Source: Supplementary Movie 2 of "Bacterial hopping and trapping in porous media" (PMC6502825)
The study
The authors image single Escherichia coli swimming in transparent 3D porous media, made of jammed hydrogel particles (about 10 µm) swollen in liquid LB medium, and ask how confinement in the pores affects their motility. In unconfined liquid these bacteria alternate runs, driven by a rotating bundle of flagella, with tumbles, when the bundle comes apart.

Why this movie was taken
Other recordings follow only the cell body; here the flagella are labelled too. One E. coli cell (strain W3110) is filmed by confocal microscopy in a medium with characteristic pore size 2.5 µm. Green is GFP, expressed constitutively throughout the cytoplasm, and shows the cell body; magenta is Alexa Fluor dye staining the flagella. The hydrogel is not labelled, so pore walls are not seen. The image is a 2D view of 3D motion. Single panel; printed clock runs from 0.00 to 16.70 s, about 0.07 s per frame (243 frames). Scale bar 5 µm.

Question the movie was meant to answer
How do the cell body and flagella behave over time in the confined pore space, and how is the arrangement of the flagella related to the cell's movement?

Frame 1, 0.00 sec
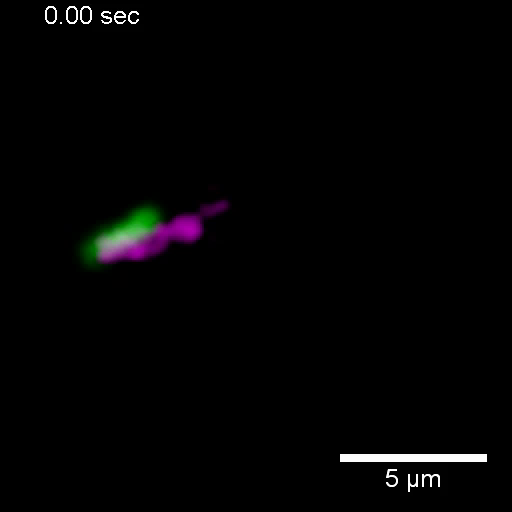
A single E. coli cell sits in a pore of jammed hydrogel whose walls are invisible here. The species normally carries several flagella scattered over its sides, each a stiff helical filament turned at its base by a rotary motor that is powered by protons flowing into the cell. When the motors all turn counterclockwise, the filaments wrap together into one bundle that pushes the body from behind; when one or more switch to clockwise, the bundle loosens and the cell tumbles to a new heading. In a pore about 2.5 µm wide, the cell, roughly 3 µm long, may not have room to turn, and a wall could block its path or hinder the filaments. The experiment can test whether bundle and movement still go together there.

At this moment the flagella look gathered rather than splayed: the dye-stained filaments lie along one flank of the GFP-filled body and continue past one pole as a single narrow tail of about 2 µm, roughly in line with the long axis. The uneven, beaded tail probably reflects helical turns blurred by rotation or passing out of focus. This arrangement fits a bundle ready to push the cell with its bare pole leading, but one frame cannot show whether the cell is swimming or wedged in place.

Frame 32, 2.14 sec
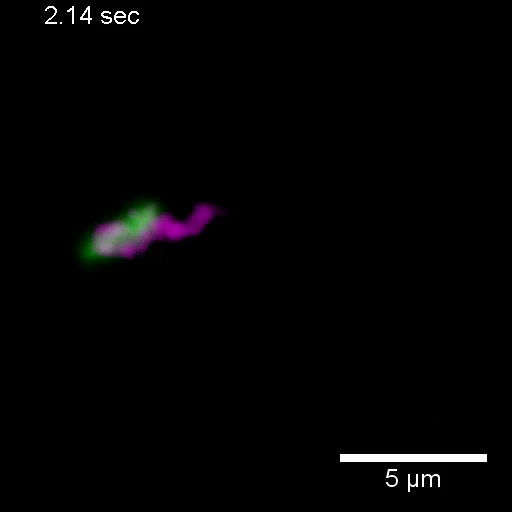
The cell is trapped, yet its flagella keep moving. Over 2.1 s the body makes no net advance, although a free E. coli swimming at a typical 20–30 µm/s would have covered some 50 µm, so the gathered filaments seen at the start did not mean a run.

The bare pole stays almost fixed while the flagellated end rocks through a few tens of degrees. The filaments appear along one flank, then the other, then across the body, but always trail past the same pole. This fits motors that are still powered: the filaments turn and the body probably counter-rolls, carrying their bases around with it. The bundle may be pressing the bare pole into a wall or narrow throat, which would explain the pivot, though the gel is unseen.

The filaments alternate between a broad, ragged mass and the slim, wavy tail present now. That could be partial loosening and regathering, or rotation blur and changing focus; no wide splaying or reorientation is visible.

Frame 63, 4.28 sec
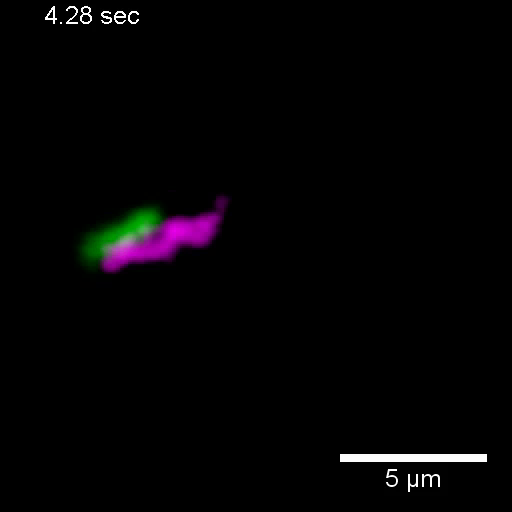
The cell is still trapped after more than 4 s, with its flagella trailing past the same pole. In liquid, E. coli runs typically last about 1 s and tumbles a tenth or two of that, so an unconfined cell would probably have passed through several run–tumble cycles and left the field. This one neither advances nor turns around.

The body appears to roll, carrying its filaments round with it. When the filaments lie along one flank, at 2.48 s and now, the body tilts to the other side; at 2.83 and again at 3.17 s the arrangement is mirrored, with a swap back between. Crossing the body one way the filaments look bright and broad (2.97, 3.93 s), and crossing back they look faint and slim (2.55, 3.79 s). They probably pass over one face in focus and over the other out of focus, so this is rolling more than rocking from side to side. A torque-free cell's body must turn against its bundle, but roll rates in liquid, often tens per second, would be too fast to follow here.

Much of the change between slim tail and broad clump therefore comes from the roll, not from unbundling. A possible exception is a strand that bends outward beside the bare pole at 3.31 s and is gathered again by 3.38 s; one filament may have slipped loose briefly.

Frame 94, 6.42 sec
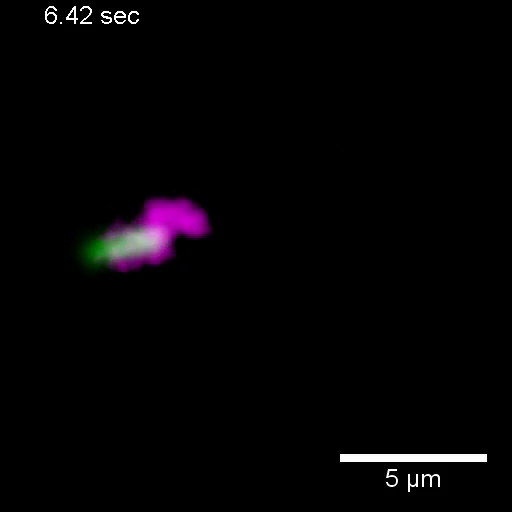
The cell remains trapped: its bare pole stays nearly in place while its flagella pass again and again through the same few arrangements. The filaments lie along one flank at 4.28 s and the other at 4.62 s, and they lie along the first again at 5.38 s and at 6.07 s, with further swaps between. The whole cycle of flank, bright crossing, other flank, faint crossing seems to repeat nearly four times a second. Such recurrence, always in the same order, fits motors that keep working and a body that keeps rolling one way, although faster rolling could look like this at 0.07 s per frame.

The filaments now form a stubby, hooked clump over 1 µm thick beside the pole, with more along both flanks. The same thick clump appeared at 4.97 s, also as the filaments crossed the body's bright face. Because it returns at that stage of the roll, it is probably the usual bundle seen from a particular side and widened by its own turns and by wobble, rather than filaments coming apart. A helix bent against the unseen gel could add to its width. Nothing in this stretch shows the bundle opening, and the body has not reoriented enough to escape.

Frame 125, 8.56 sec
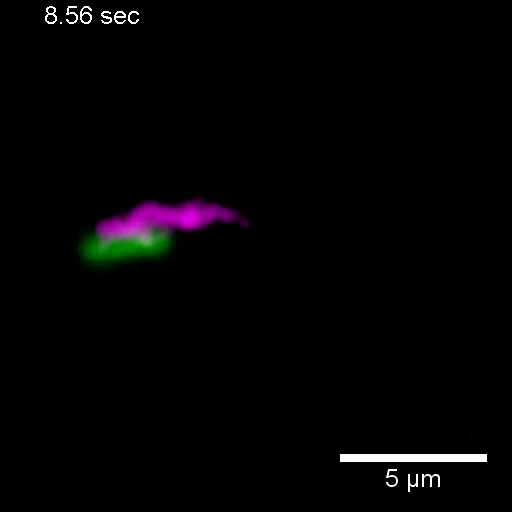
The cell is still trapped, but its flagella come apart and regather in a new and longer arrangement, the largest change since the movie began. At 7.80 s filaments spread along both flanks and past the bare pole; at 7.87 s some jut about 1 µm sideways near that pole, and by 7.94 s the trailing tail has largely gone. Two strands trail at 8.00 s, and by 8.21 s they have drawn into one long wavy bundle. One or more motors probably switched to clockwise and back, although a wall catching a filament could also have pulled it aside.

The cell does not return to its earlier posture. The tail, which had averaged 1.6 µm beyond the pole, now reaches 2.5–3 µm; it points about 10° away from its old direction, and the body's average tilt has shifted by several degrees the same way. The filaments have probably bundled more fully or found more room, though a tail that had been tilted out of the focal plane would also look longer now.

At 8.21 s the bundle's waves repeat roughly every 2 µm, nearer the long pitch of E. coli's normal helix, which goes with counterclockwise rotation, than the 1.3 µm of the curly form (PMC7522084). Yet regathering frees nothing: the bare pole holds its place and the bundle still swaps flanks. A formed bundle is therefore not sufficient for movement, probably because the cell still points into an obstruction.

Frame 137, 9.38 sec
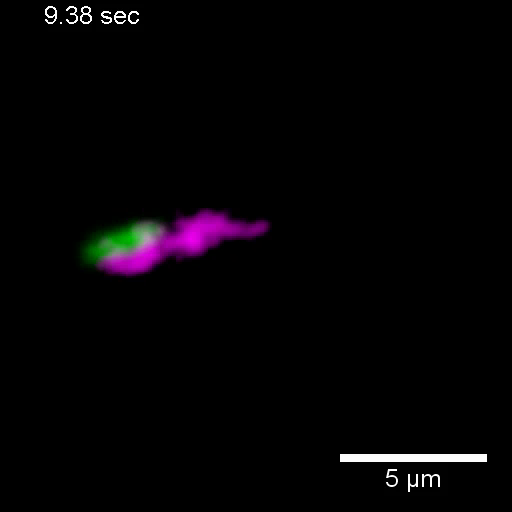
The regathered bundle now holds together for roughly a second, about as long as a typical free-liquid run, yet the cell stays trapped with its bare pole in place. Continued confinement, rather than lack of a bundle, is therefore the likelier limit on movement during this stretch.

The filaments still lie along one flank at 8.90 s. By 8.97 s the flagellated end of the body has swung away by roughly 25°, leaving the bundle to emerge from the opposite flank near mid-body. The filaments then cross the body, lie along the first flank again at 9.18 s, and are back along the second from about 9.3 s, while the tail keeps pointing much the same way and now reaches about 3.5 µm past the pole. Swapping flanks thus does not require the bundle to come apart: side-anchored filaments can be carried around as the body counter-rolls, probably with the pore limiting the swing. The tail's thicker, ragged middle could be slight loosening or blurred helical waves, but no filament clearly separates.

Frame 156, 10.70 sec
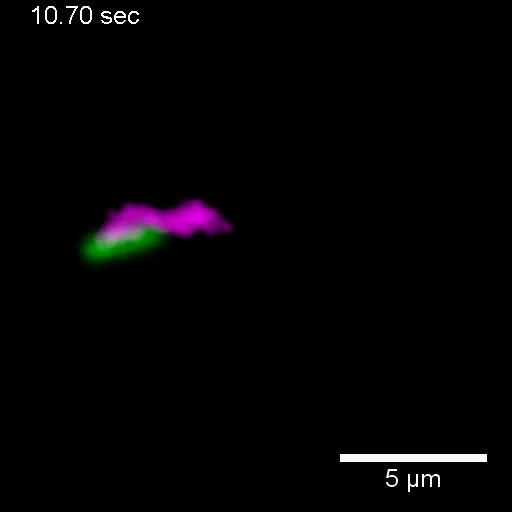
The cell remains trapped, and its bundle keeps its length while the body rolls beneath it. At 9.59 s the filaments form a wavy bundle along one flank. They reach the other flank by 9.73 s as the body swings by about 30°, and the whole swap recurs about every half second: back by 9.94 s, over again by 10.14 s, back by 10.35 s and over once more now.

The bundle looks ragged at 10.07 s and blunt or forked at 10.28 s, then slim at 10.49 s. The broad views come as the filaments cross the bright face of the body and the slim one as they cross the faint face, so they probably show one rolling bundle from different sides rather than loosening and regathering. A short strand stands off sideways from the bundle at 10.42 s and is gone in the next frame; this could be one filament out of phase, or a helical turn passing through focus.

Faster rolling could be undersampled, so the half-second cycle is not a reliable roll rate. The present bends lie about 2 µm apart, again closer to the normal helix than to a tightly coiled form. The bare pole stays put, and no wide opening of the bundle accompanies this rolling.

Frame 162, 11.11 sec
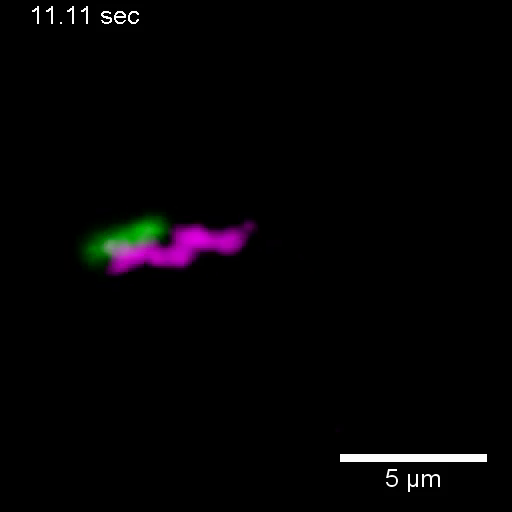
The cell remains trapped and turns through what looks like most of one roll in less than half a second, its bundle still gathered. From 10.76 to 10.97 s the body swings steadily by some 25° about its bare pole while the filaments, faint at first over the body, move out along one flank. At 11.04 s they cross the body's bright face, overlapping both flanks; at 11.11 s they form a slim zigzag bundle on the other flank, reaching about 3 µm past the pole, and the body has tilted back. A faint crossing, one flank, a bright crossing and then the other flank is the order expected if the filaments travel round the body, so this is better read as rolling than as loosening and regathering, or as rocking to and fro.

At 10.97 s a fainter loop bows half a micrometre or more from the main bundle, which still keeps a thin trailing tip. It may be one or a few filaments out of step, but a helical turn partly out of focus could look the same. Undersampling could also make a faster roll look this smooth. The bare pole has stayed in place throughout, so the cell has neither escaped nor reoriented.

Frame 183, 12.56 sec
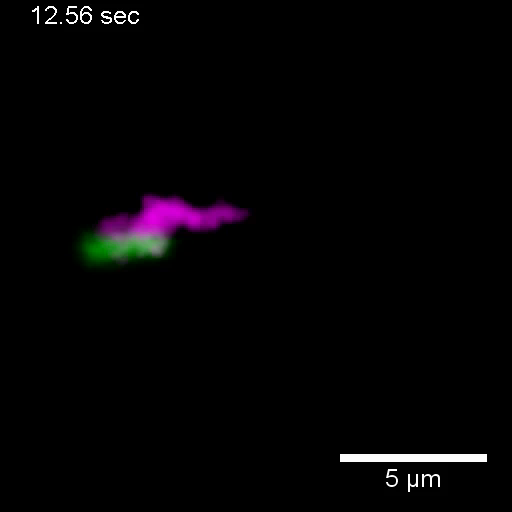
The cell is still trapped, and its gathered flagella turn with the body without pushing it forward. The filaments lie along one flank at 11.11 s, the other at 11.52 s, the first again at 11.87 s, the second at 12.08 s, the first at 12.21 s and the second now, so the swap and return take about half a second or less. The flagellated end tilts oppositely each time, over a range of about 25°, about the nearly fixed bare pole. The tail nevertheless keeps trailing in much the same direction. The hook, a short flexible joint between each motor and filament, probably allows this by transmitting rotation while the body tilts.

At 12.28 s a thin strand arcs from the side of the body, leaves a gap, and rejoins the thicker tail. This could be one or a few side-anchored filaments feeding into a common bundle, or a strand working loose. The knob and apparent break at 12.08 s more likely reflect a helical bend leaving the focal plane. No wide splaying is visible, and the cell has not turned toward an exit.

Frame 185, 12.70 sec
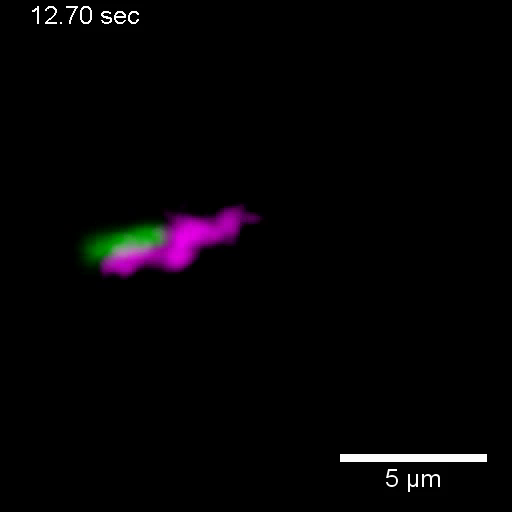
The trapped cell's bundle moves from one flank to the other in 0.14 s while still gathered, and this swap is caught midway. At 12.56 s the filaments lie along one flank; at 12.63 s they straddle both flanks and overlap the body brightly; now they lie along the other flank, while the flagellated end has tilted the opposite way by somewhat under 10°. Filaments carried around by a counter-rolling body would pass through these arrangements, with no need to separate.

The filaments had lingered along the first flank for three frames, so the quick crossing is only part of a roll. The recent cycles, about half a second each, suggest roughly two apparent turns per second. If no turns were missed between frames, that is well below typical free-swimming rates, as expected if the pore adds drag; a much faster roll sampled every 0.07 s could look the same.

The bundle's own turning cannot be followed at all: bundles of this strain in liquid turn about 115 times a second (PMC7522084), some eight turns per frame, so the changing positions of its waves do not show which way it rotates. The tail still reaches about 3 µm past the pole and the bare pole has not advanced, so any thrust remains unproductive.

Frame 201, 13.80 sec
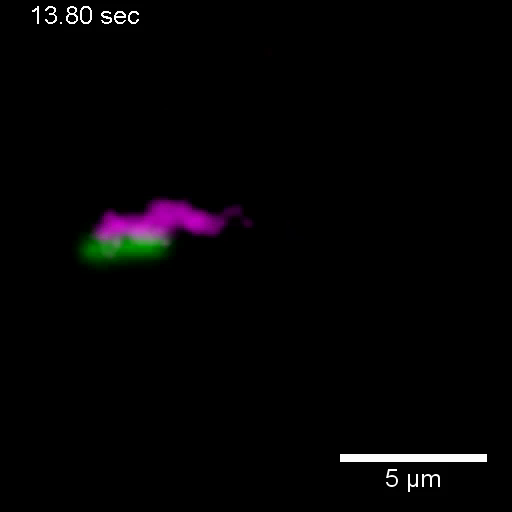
The cell stays trapped while its body keeps rolling under its bundle. Its filaments have left the flank they occupied at 12.70 s by 12.90 s, then lie on opposite flanks in turn at 13.25, 13.46, 13.59 and 13.80 s, with the body tilting the other way each time. If each swap is half a roll, the rate is about 2–3 turns per second, though faster rolling could be undersampled.

At 13.25 s the filaments appear divided: a strand about 2 µm long lies along one flank, separated from the tail, while the body tilts to roughly 25°. One or a few filaments may have slipped out of the bundle. However, a gap at much the same place near mid-body also appeared at 12.28 s, when the body was tilted in a similar way, so part of a helical turn leaving focus at this stage of the roll is at least as likely. By 13.46 s the filaments run together, and the tail now tapers to a faint, wavy tip, perhaps only the longest filaments. Neither arrangement shifts the bare pole, and the cell has not been reoriented.

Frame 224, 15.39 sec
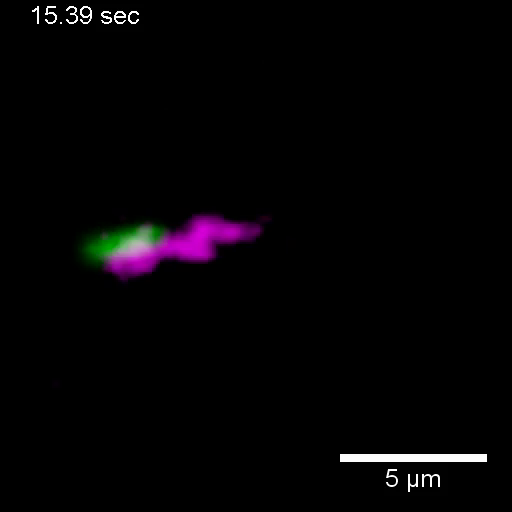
The trapped cell goes on rolling with its flagella gathered, again without moving. At 14.08 s the filaments form a clean wavy bundle along one flank, about 5 µm long in all, with crests roughly 2 µm apart, nearer the normal pushing helix than a tightly coiled form. At 14.35 and 14.63 s they cross the body, overlapping both flanks and thickening behind the pole, and they then reappear along a single flank. Their broadening at each bright crossing probably comes from the roll, so it is not good evidence of loosening.

At 15.11 s a short strand juts from one flank, separated from the tail, and by 15.39 s the filaments again look like one common bundle. A similar separation came at 13.25 s, again with the body tilted away from that flank, so a bend leaving focus is as likely as a filament working loose.

The flagellar signal also fades and the tail appears broken at 14.84 s while the body stays sharp. Because the signal returns, filaments were probably not lost but carried out of focus over the near or far face of the body, as rolling would do. The bare pole still holds its place, and none of this has freed the cell or turned it.

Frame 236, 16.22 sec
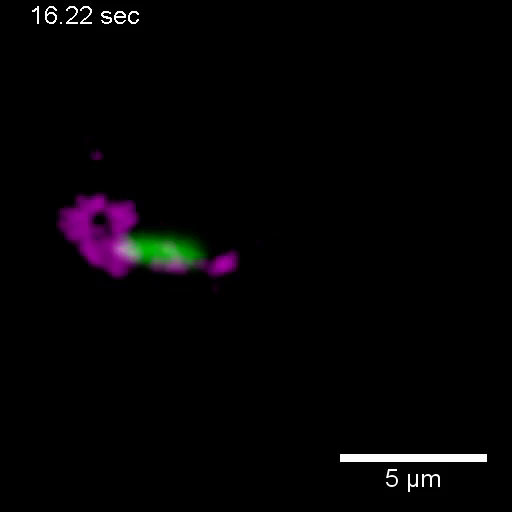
The cell finally comes unstuck as its bundle breaks apart and its flagella move to the opposite pole. The trailing bundle is intact at 15.94 s; at 16.01 s it has opened into a loop behind the pole, and by 16.08 s the tail has gone, leaving filaments along both flanks and up to the formerly bare pole. At 16.15 s a thick strand arcs away from that pole and the body, still in place, has tilted by nearly 20°. By 16.22 s most filaments extend past that pole in a scalloped loop nearly 3 µm across, a short strand remains at the other end, and the body has backed out by about 1 µm. With the push probably now directed away from the obstruction, the cell could leave the way it came in.

Several motors probably switched to clockwise together, and the loop's small lobes could be filaments forced into a tighter helical form. In semi-solid agarose this strain also escapes by reversing without turning its body, and in other E. coli such reversals involve a change from normal to curly filaments (PMC7522084). Yet jammed cells that cannot switch their motors can also let the bundle roll round to the other pole, taking about 0.5 s (PMC7326100). The quicker change here, about 0.2 s, favours switching without proving it.

The filaments pass through intermediate positions while the body stays put, so a fast end-for-end flip of the body is unlikely.

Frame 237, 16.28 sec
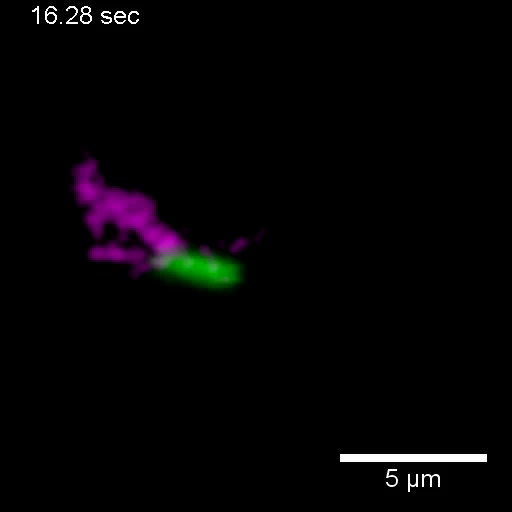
The cell is now swimming out of its trap, old trailing pole first, while its flagella are still gathering behind it. The body advances about 1.3 µm in one frame, roughly 20 µm/s and close to free-swimming speed, after more than 15 s of no net movement. The loop has opened into a thick, bent strand over 4 µm long, trailing from the formerly bare pole. Its far end stays near the loop's old position as the body pulls ahead, so drag may be helping to draw the filaments out.

Most motors have probably returned to counterclockwise, now pushing from the opposite end. The bundle is incomplete: a separate strand about 2 µm long splays beside it, and a faint one remains near the leading pole. Useful thrust therefore does not seem to need a tight bundle, only most filaments on the side away from the obstruction. Recoil from the gel could also contribute to this first displacement.

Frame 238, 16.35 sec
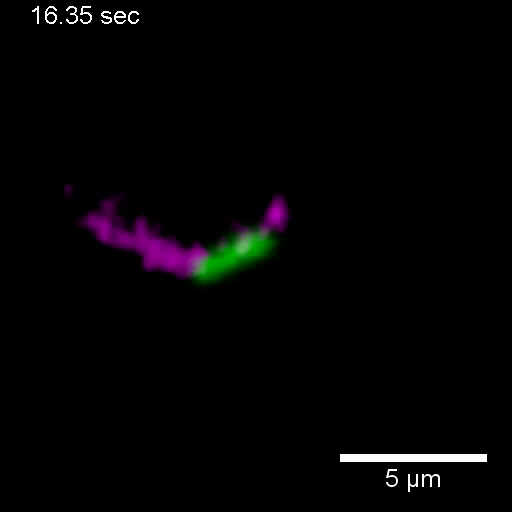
The escaping cell keeps swimming, and its flagella are drawing together into one bundle behind it as it turns. The body advances another 1.3 µm or so in 0.07 s, again close to 20 µm/s. This sustained speed makes flagellar thrust a much better explanation than a single recoil from the gel. The separate side strand is no longer distinct, and most filaments now form one ragged tail about 4 µm long from the formerly bare pole, as expected if most motors are again turning counterclockwise.

The body also swings by about 35–40°, so the bundle meets it at a marked bend, which flexible hooks probably allow. An unseen wall may be steering the leading pole, but off-axis thrust or wobble could turn the body too. Bundling is still incomplete: a bright clump about 1 µm long projects from the leading pole, probably one or a few filaments not yet swept back. They do not prevent rapid movement.

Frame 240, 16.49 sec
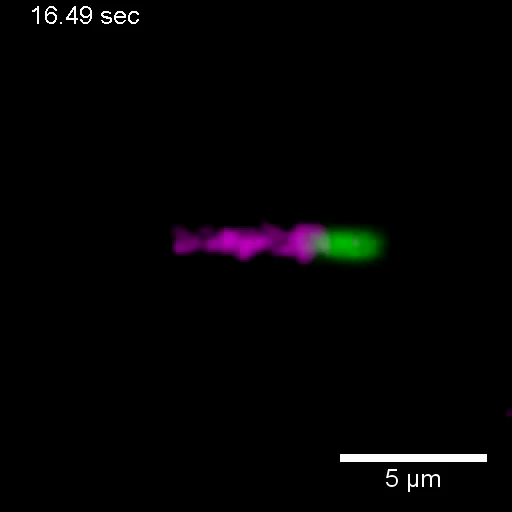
The escaping cell has entered what looks like a normal run: its bundle is now straight behind it, and it has sped up. The body advances about 2 µm per frame, some 25–30 µm/s, against roughly 20 µm/s just before. By 16.42 s it has swung by about 25° into line with the filaments, removing the bend, and it then holds that heading. Aligned filaments push along the body axis, which may explain the gain, although a more open stretch of pore could also help.

The clump at the leading pole is swept back. At 16.42 s it hardly moves while the body passes, leaving an isolated strand about 2 µm to the side near the trailing pole; by 16.49 s it is gone. Drag probably folded this filament into the bundle, with its connection out of focus, but shearing off is possible. The bundle, about 5 µm long, shows bulges roughly 2 µm apart, again near the normal pushing pitch. Its ragged width suggests that packing is still imperfect, or blurred by rotation.

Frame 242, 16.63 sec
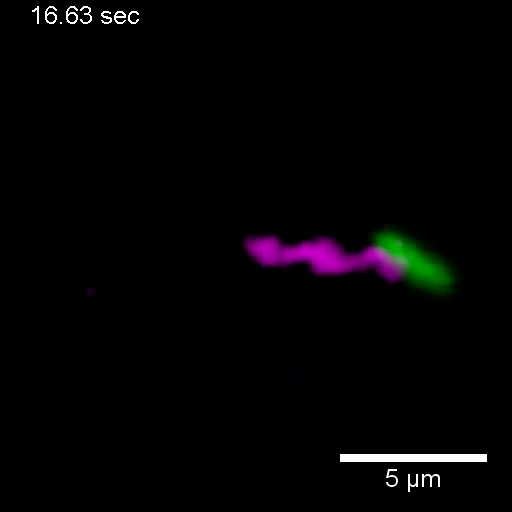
The escaping cell's bundle tightens into a clean helix, but its run falters. By 16.56 s the body has advanced almost 2 µm, about 27 µm/s, but by 16.63 s it gains only another half micrometre or so, about 8 µm/s. The bundle stays gathered, its ragged outline replaced by a wavy one with crests roughly 2 µm apart, so loss of bundling does not explain the slowdown.

The body has also swung by about 30° from the bundle's line, mostly before it slowed, and the filaments now lie along one flank. This echoes the tilted posture seen in the trap. A pore wall has probably deflected the leading pole and is adding drag, although normal wobble could also tilt the body. Motion out of the plane could hide some speed, but the body's full projected length makes a steep dive less likely. It is too early to call this a new trapping event.

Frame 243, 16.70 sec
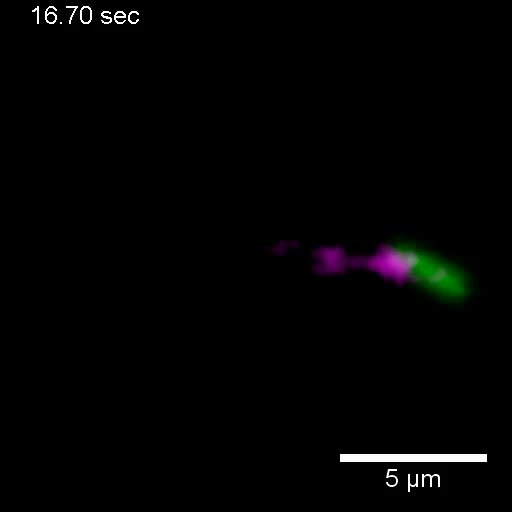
The escaping cell keeps swimming, but slowly: the body gains about 0.6 µm, or roughly 9 µm/s, still tilted some 30° from its bundle. A second slow step makes contact with a pore wall more plausible, although the flagella and, slightly, the body now dim. The cell is probably also leaving the focal plane, so out-of-plane motion may hide more speed than I allowed at 16.63 s.

The tail looks broken, with a faint detached tip, but its two main bulges remain about 2 µm apart and in line, so one helix passing out of focus is likelier than unbundling. Filaments have left the flank to overlap the rear pole and mid-body, as continued body rolling would produce.

The movie ends with the cell moving. Its bundle was mostly gathered through more than 15 s of trapping; escape came only when it broke apart and re-formed at the other pole. In this one cell, bundling alone did not permit movement, and unbundling probably allowed the thrust to be redirected.

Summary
*E. coli* swims by turning several side-anchored helical filaments, which normally bundle behind the body when their motors rotate counterclockwise. This cell stayed trapped from 0.00 to about 16.1 s. One pole held nearly still while the flagella, mostly gathered, trailed past the other. The filaments passed from flank to flank, brightly over one face of the body and faintly over the other, in a constant order, as expected if the motors kept turning and the body counter-rolled. Most apparent thickening and thinning of the bundle followed this roll.

At 7.80–8.07 s the bundle came clearly apart and regathered without freeing the cell. Its tail afterwards stayed longer (about 2.8 against 1.6 µm) and turned by about 10°, and the apparent roll slowed from roughly four to just over two cycles per second, though faster rolling could be undersampled.

At 16.01–16.08 s the trailing bundle opened and disappeared. By 16.22 s most filaments extended from the formerly bare pole and the body had begun backing out. It swam at roughly 20 µm/s by 16.28 s while the new bundle was still gathering, reached 25–30 µm/s by 16.49 s, then slowed to about 9 µm/s by 16.70 s, perhaps against another wall or partly out of plane. Motor reversal probably triggered the release, but motor direction was not measured.

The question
The movie answers it partly. It shows clearly that a gathered bundle does not guarantee movement: at 8.56 and 12.70 s the filaments are bundled, yet the cell is trapped. Nor does every unbundling release it (7.80–8.07 s), although that one left the cell in a new posture. Escape accompanied unbundling and re-formation at the opposite pole (16.01–16.28 s), followed by a run with a rear bundle (16.35–16.70 s). Bundle position relative to the obstruction therefore seems to matter more than bundling itself. That unbundling allowed the escape is likely from the timing. The study's companion movie of flagella shows a second cell, trapped for just over 1 s, that likewise left as its filaments shifted to the other pole, but two cells do not establish the cause. The walls are invisible, and frames 0.07 s apart cannot resolve bundle rotation or all brief unbundling.

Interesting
First, the cell apparently left by moving its flagella to the other pole rather than turning its body. This could let a cell back out of a dead end too narrow for turning. I am fairly confident, because the filaments pass through intermediate positions while the body stays put. This strain reverses similarly when stuck in agarose (PMC7522084). Faster 3D imaging with a marker on one pole would confirm it.

Second, a mostly gathered bundle persisted far longer than a typical free-liquid run. Confinement may hold filaments together after motors reverse, or load may suppress switching: a sudden rise in load makes motors turn only counterclockwise until they adapt over minutes (PMC8440544). I am unsure which, and brief tumbles could be missed. Motor switching may not even be needed for escape, since jammed *cheY* mutants, which cannot switch, still reverse (PMC7326100). Comparing trapping times of such mutants and wild type in the same pores, at high frame rates, would help.

Third, the cell swam at about 20 µm/s with a splayed strand and filaments still at its leading pole (16.28–16.35 s). Most filaments on one side may give enough thrust. The speed is reasonably clear, but gel recoil could have helped initially. Tracking speed against filament arrangement in many escapes would test this.

